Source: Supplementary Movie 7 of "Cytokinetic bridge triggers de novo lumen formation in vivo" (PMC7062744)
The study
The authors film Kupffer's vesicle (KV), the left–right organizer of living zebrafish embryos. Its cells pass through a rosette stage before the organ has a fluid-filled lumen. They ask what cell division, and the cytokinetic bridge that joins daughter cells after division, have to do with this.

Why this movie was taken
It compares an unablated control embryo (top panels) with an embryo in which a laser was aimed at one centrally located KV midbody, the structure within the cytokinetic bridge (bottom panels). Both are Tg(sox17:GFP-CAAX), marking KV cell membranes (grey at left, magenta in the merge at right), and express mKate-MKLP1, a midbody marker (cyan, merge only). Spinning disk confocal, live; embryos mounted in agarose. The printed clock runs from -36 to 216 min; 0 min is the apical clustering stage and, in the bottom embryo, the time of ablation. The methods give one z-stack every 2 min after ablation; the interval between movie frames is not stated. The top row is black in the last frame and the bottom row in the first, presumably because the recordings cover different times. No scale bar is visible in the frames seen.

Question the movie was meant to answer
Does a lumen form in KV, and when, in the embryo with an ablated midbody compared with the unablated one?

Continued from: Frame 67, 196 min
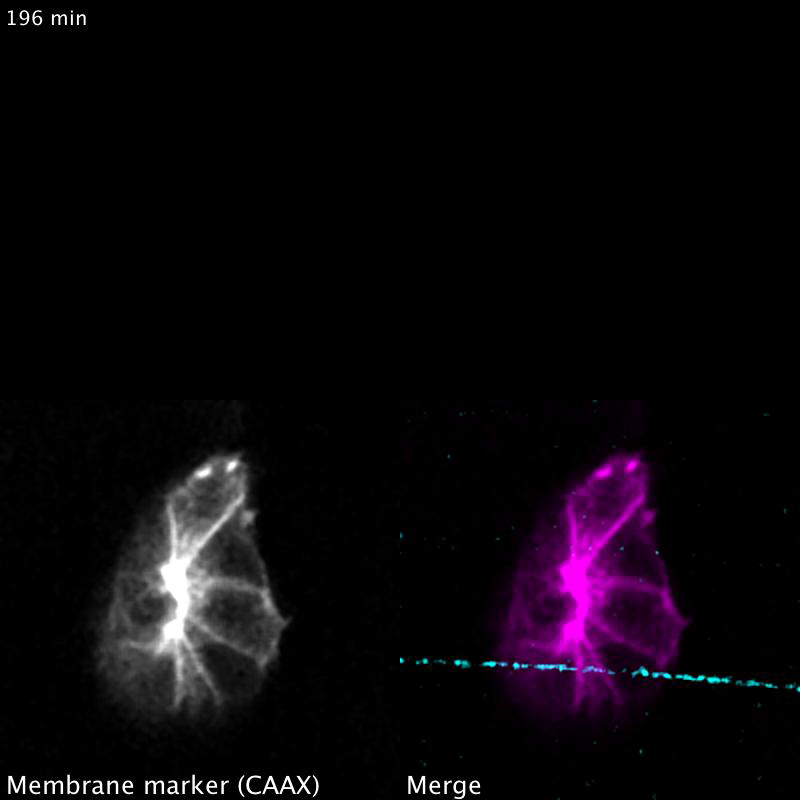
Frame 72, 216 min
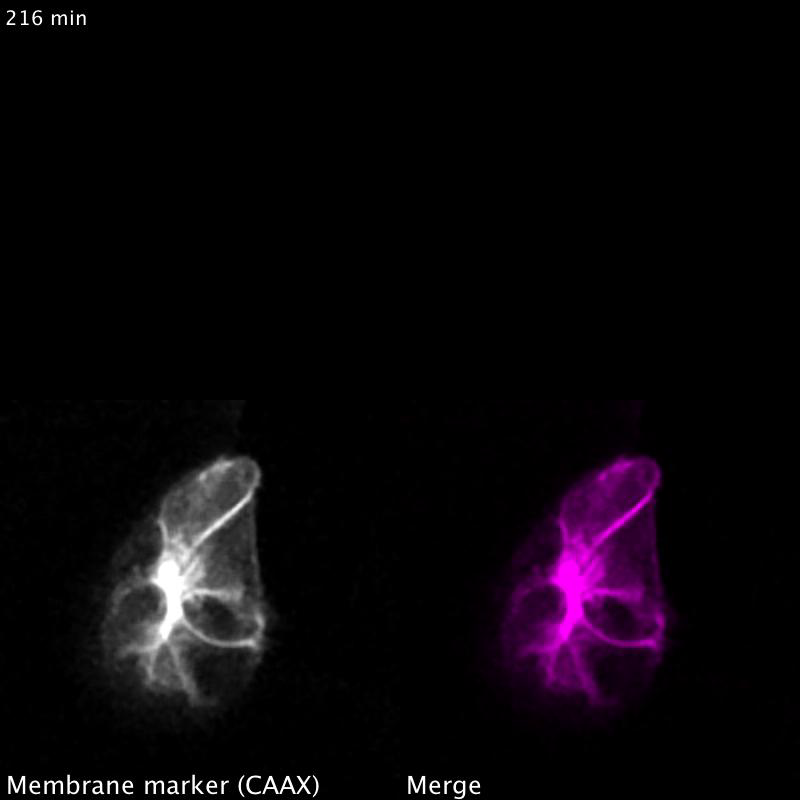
The ablated embryo's cells finish the recording still joined at their apical ends, with no lumen resolved at 216 min. What I first called delayed opening is therefore failure throughout this movie, whereas the control opened by 20 min. The two dense patches merge again into one thick apical focus, with lateral membranes still radiating from it, so the cells keep remodelling contacts without separating their apical surfaces.

The dark oval beside the focus is most likely a cell: the wedge-shaped neighbour narrows from 200 to 208 min, and its outline reaches the outer edge, where small protrusions or blebs appear. The rounded profile opposite is probably another cell. The pointed cell's tip becomes rounder and loses its bright membrane spots.

This fits a bridge or midbody helping to open the lumen, perhaps by guiding apical vesicle delivery, but laser damage remains possible without an off-target shot. MKLP1 signal is missing from the last frame, so midbody fate stays unknown.

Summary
Kupffer's vesicle forms when sox17-positive cells gather their apical ends into a rosette, then separate those surfaces around fluid. In other work, Rab11 is needed to bring CFTR to the apical side [PMC10212091], and chloride secretion drives inflation. The control cells went from a loosely organized cluster at -36 min to a single rosette by about -4 min, while a row of MKLP1 puncta drew together along its apical bar. A slit appeared at 16 min and a small lumen by 20 min; it was round at 32 min and nearly doubled in width by 48 min, mostly between 36 and 44 min, after which that recording stopped.

The other embryo's cells had also clustered at 0 min. The laser removed one central MKLP1 punctum and briefly dimmed the membrane there, which was bright again by 4 min. A central gap present before the shot closed by about 16 min. The cells then kept a rosette but did not inflate it. Their apical focus held a tiny gap from 44 to 68 min, was a continuous bar by 124 min, two patches joined by a thin line at 196 min and one thick focus at 216 min. Outer edges kept moving, so the cells were probably alive.

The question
The control opened a lumen by 16–20 min, and it was unmistakable at 32 and 48 min. The ablated embryo inflated no lumen through 216 min. Its tiny gap at 44–68 min stayed smaller than the control's first slit and was lost when the view changed between 68 and 72 min; the larger dark space that followed, at 72–92 min, was probably a cell. The movie therefore answers clearly for a large, inflating lumen, but only partly for a tiny or slit-like one, because saturated membrane signal and a changing plane could hide it. It only partly supports a role for the bridge: there is one embryo per condition and no off-target shot, and loss of the punctum cannot separate cutting from bleaching. In later work, ablating several non-dividing KV cells left lumens normal [PMC12148018], which makes general laser damage less likely but is not the same shot. Opening after 216 min also remains possible.

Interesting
First, the ablated cells held their apical focus for over three hours while it changed shape, and a tiny gap lasted over 20 min without inflating. Apical gathering may be maintained separately from opening, and opening may stall after it begins. I am fairly confident of the persistence, less of the gap being a lumen. Imaging aPKC, ZO-1, Rab11 and CFTR after ablation would show whether polarity holds and whether vesicles stall; forskolin could test whether secretion is limiting.

Second, other MKLP1 puncta near the centre survived the shot: one beside the round cell is clear at 8 and 12 min, and one sits at the apical focus at 36, 44, 48 and 60 min. Yet no lumen inflated. Either particular bridges matter or local damage blocked opening; I cannot choose. Ablating peripheral midbodies, or shooting nearby membrane at matched power, would separate these.

Third, MKLP1 puncta surrounded the control lumen as it appeared, one stayed at its edge from 24 to 36 min, and none was at the rim by 48 min. Midbodies may matter for starting rather than expanding it. This is tentative, given bleaching and plane changes; tracking midbodies in 3D and ablating them after opening would test it.

